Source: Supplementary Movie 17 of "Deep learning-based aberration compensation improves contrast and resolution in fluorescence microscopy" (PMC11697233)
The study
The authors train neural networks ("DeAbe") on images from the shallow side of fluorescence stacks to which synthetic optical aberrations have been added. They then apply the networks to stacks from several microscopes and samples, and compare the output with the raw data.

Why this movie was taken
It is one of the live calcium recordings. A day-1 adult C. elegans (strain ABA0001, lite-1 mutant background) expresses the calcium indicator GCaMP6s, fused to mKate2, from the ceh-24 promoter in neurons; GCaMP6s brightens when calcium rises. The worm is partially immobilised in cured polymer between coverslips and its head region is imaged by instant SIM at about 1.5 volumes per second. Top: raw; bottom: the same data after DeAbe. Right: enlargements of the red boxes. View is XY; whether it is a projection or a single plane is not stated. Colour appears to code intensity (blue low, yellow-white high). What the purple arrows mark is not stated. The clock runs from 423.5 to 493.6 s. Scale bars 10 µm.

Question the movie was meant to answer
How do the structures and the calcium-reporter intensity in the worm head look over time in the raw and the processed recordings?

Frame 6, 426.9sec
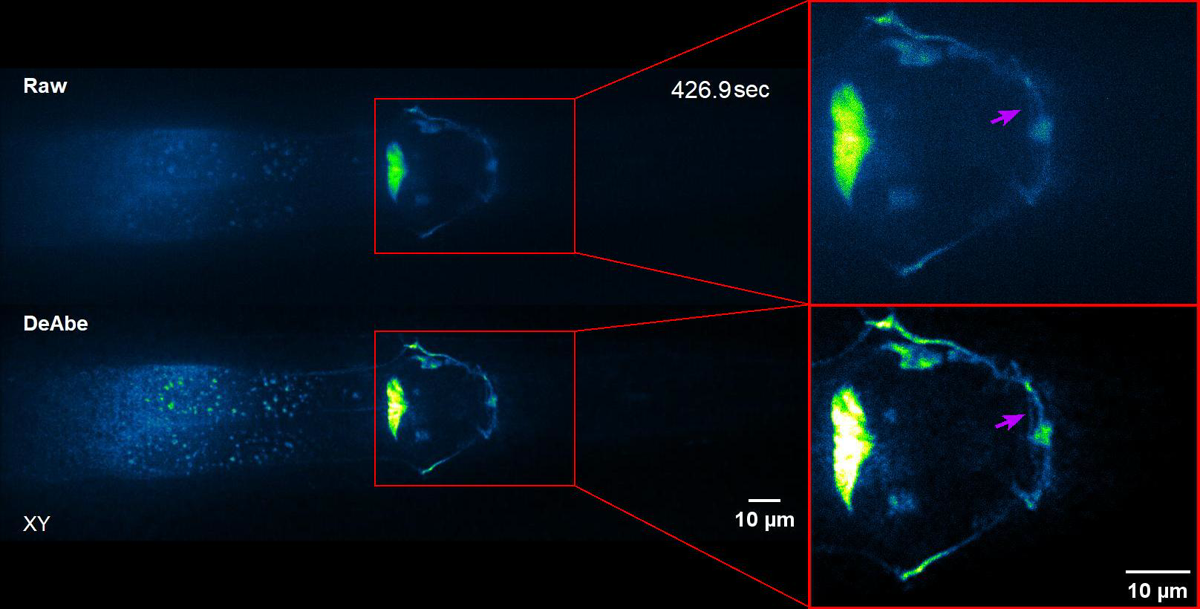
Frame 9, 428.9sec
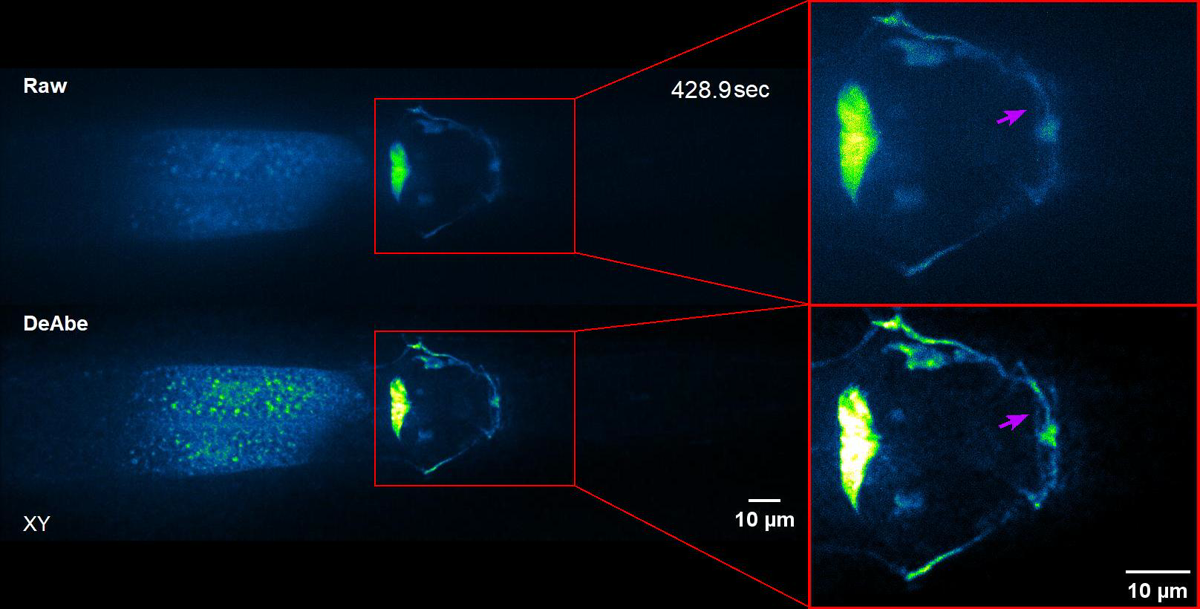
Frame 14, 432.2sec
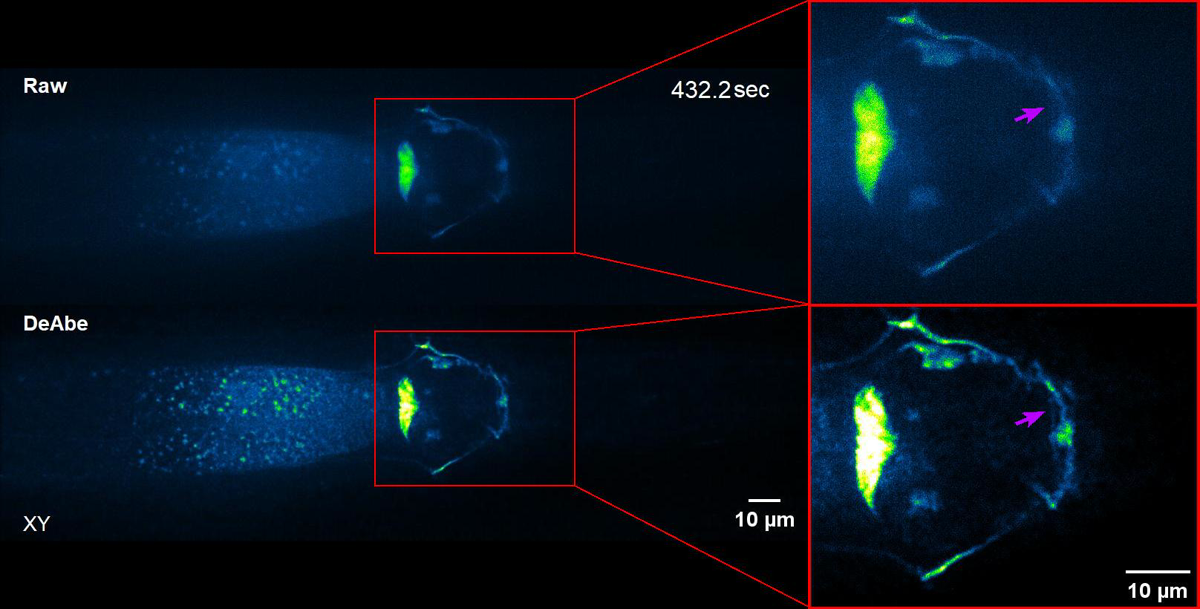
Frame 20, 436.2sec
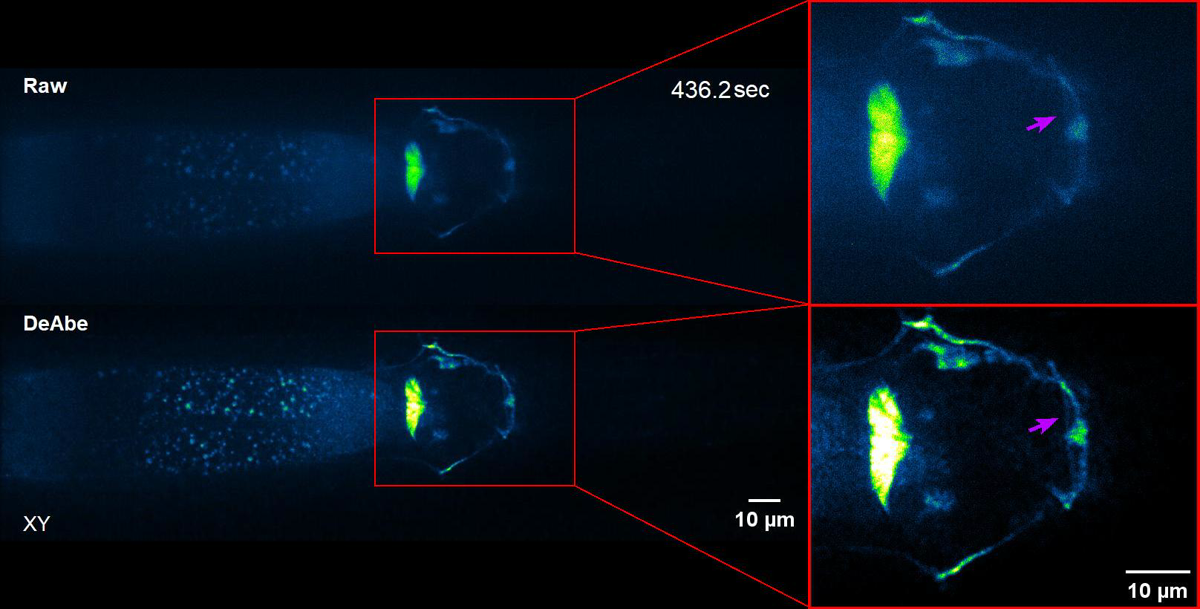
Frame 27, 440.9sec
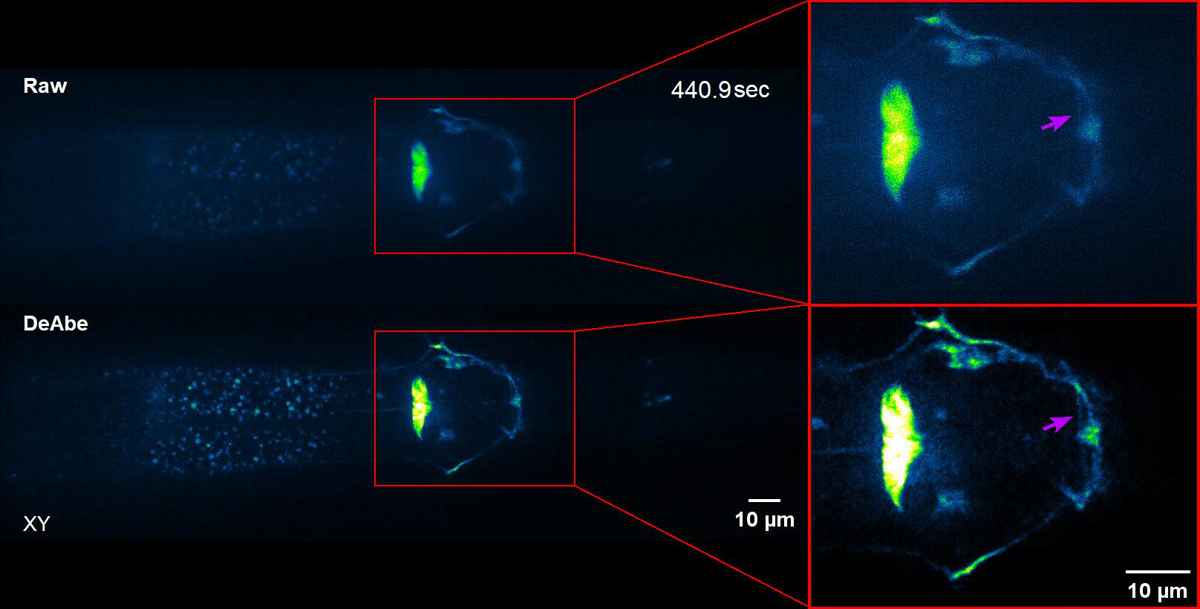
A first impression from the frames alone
Gut calcium rises recur about every 11 s, but only every second one runs to the front. Seen: rises enter near 424, 435.6, 445-447.6, 458, 469, 479.6 and 490.3 s. The first, third and fifth reach the foremost gut; the second, fourth and sixth die near the rear of the granular zone; the seventh is still advancing when the clip ends. Known: gut waves that pace defecation usually come about every 45-50 s and spread by IP3-receptor release and gap junctions. Inference: the anterior cells need more than one 11 s cycle to recover, giving 2:1 conduction. Confinement, blue light or altered pacing in this worm could be responsible.

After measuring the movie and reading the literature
Alternate gut calcium waves stall, for 100 seconds
In one trapped worm, calcium waves swept forward along the gut about every 11 seconds, and for about 100 seconds (10 waves of 10) every second wave died before the front, after which the strict order broke down; the cause is untested.

First the limits: this is one worm. There is no light or confinement control and no perturbation, and the tail end, where gut waves usually start, is out of view. The cause is untested.

Normally a calcium wave runs up the C. elegans gut every 45-50 s. Here rises enter the visible rear gut about every 11 s. In the clip waves 1, 3 and 5 reach the front and 2, 4 and 6 fade about 65-95 um behind m8, leaving at most about 2% of a run's signal at the front. Neurites, m8 and background do not share the rhythm.

Movie 15 holds the full recording of the same worm. Strict alternation covers 10 of 10 events at 399-504 s, and the cut-off seventh wave does run. Then the order fails: none, one or two stalls separate front waves, whose spacing grows to 25-41 s while the rear mostly keeps 9-13 s. So alternation is an episode, and the first reader's own test is partly met.

Why do waves stall? After 396 s, 9 of 9 scored runs came at least 18.6 s after the last front wave, and 9 of 13 stalls came within 13.3 s. Two runs were linked by hand; without them it is 7 of 7. Stalls got further when the delay was longer (Spearman -0.82; -0.80 by tracker alone). That favours slow recovery of the front over a fixed barrier. One wave near 527 s started in front and spread backward.

Several measurements speak against a simple version. Four stalls followed 20-21.4 s delays. Before 395 s, 3 of 18 front intervals were shorter than 18.6 s. Runs are larger than stalls at 100 um (p = 0.009), and size there predicts stopping point nearly as well as delay. Farther back, at 120-130 um, no size difference is detected, but only 4-7 events a side are in view. I therefore put slow recovery at about 55% and weaker alternate waves at about 23%. Blue light, confinement or lack of food could set the fast pace.

The paper plots front and rear traces in Supplementary Fig. 40e, where the doubling can be seen, but reads it as nerve ring against gut. Fig. 39 has no time course. The nearest paper opened, PMC9374441, reports short, incomplete 'echo' cycles in mutants. What is left as new is the alternating stall seen directly, and its link to time since the last front wave. Classic gut-imaging papers were not open to me. The deciding test is whole-gut imaging in several worms at graded light dose.

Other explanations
Weaker alternate waves, set at the unseen pacemaker or earlier gut: about 23%. For: runs are larger than stalls at 100 and 115 um (p = 0.009, 0.04), and size at 100 um predicts stopping point (-0.77). Against: no detectable difference at 120-130 um, but n is only 4-7 a side.
Two oscillators or overlapping tissues (gut front and rear, or gonad sheath): about 12%. For: one wave starts in front (527 s). Against: each scored run continues from a rear rise, and both kinds fill the same body width.
Fixed barrier at a cell boundary: about 5%. Against: 13 stalls stop anywhere from 44 to 100 um behind m8.
Artefact of light, normalisation, focus or motion: about 5%. Against: other structures do not follow it, raw shows it.
Why the pace is near 11 s instead of 45-50 s is a separate, untested question: blue light, confinement, lack of food or transgene.

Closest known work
PMC9374441 (opened), nearest: cycles under 17 s, 'echos', often incomplete, in flr-1 and acd-3/del-5 deficient and (cited) unc-43 mutants; also cites that ending the calcium wave early removes the front motor steps (Teramoto and Iwasaki 2006). Same: short, incomplete cycles. Differs: mutants, calcium traced only at int9, no alternation or link to recovery in passages read.
PMC4657007 (opened): forward spread lost or defective in inx-16 mutants, ectopic waves in egl-8. Same: failed spread. Differs: mutants, no 2:1 order.
PMC2409367 (opened): 45-50 s cycle; cites opposite-direction waves (Nehrke 2008), like the one here.
PMC9120479 (opened): about 45 s cycle. PMC10349088 (opened): about 50 s. No alternating failure in passages read.
Not opened: Teramoto and Iwasaki 2006, Peters 2007, Nehrke 2008, Espelt 2005; any may show partial waves.
Left as new: direct view of alternating stall and run in a lite-1 reporter worm with no known gut defect, and stopping point varying with time since the last front wave.

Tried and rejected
Strict 2:1 for the whole recording: rejected after 504 s. A fixed minimum of about 18 s between front waves: rejected, 3 of 18 earlier intervals are shorter. Long delay as sufficient for a run: rejected by 4 stalls. Equal size of runs and stalls everywhere: rejected at 100-115 um, unresolved further back. Fixed stopping place: rejected. Shared-signal artefact: not found. Alternation before 390 s: not testable. Head jerks as trigger: listed only, not tested. Discarded: front-bin onsets in a check and overlapping windows in a check, which caught the previous run.

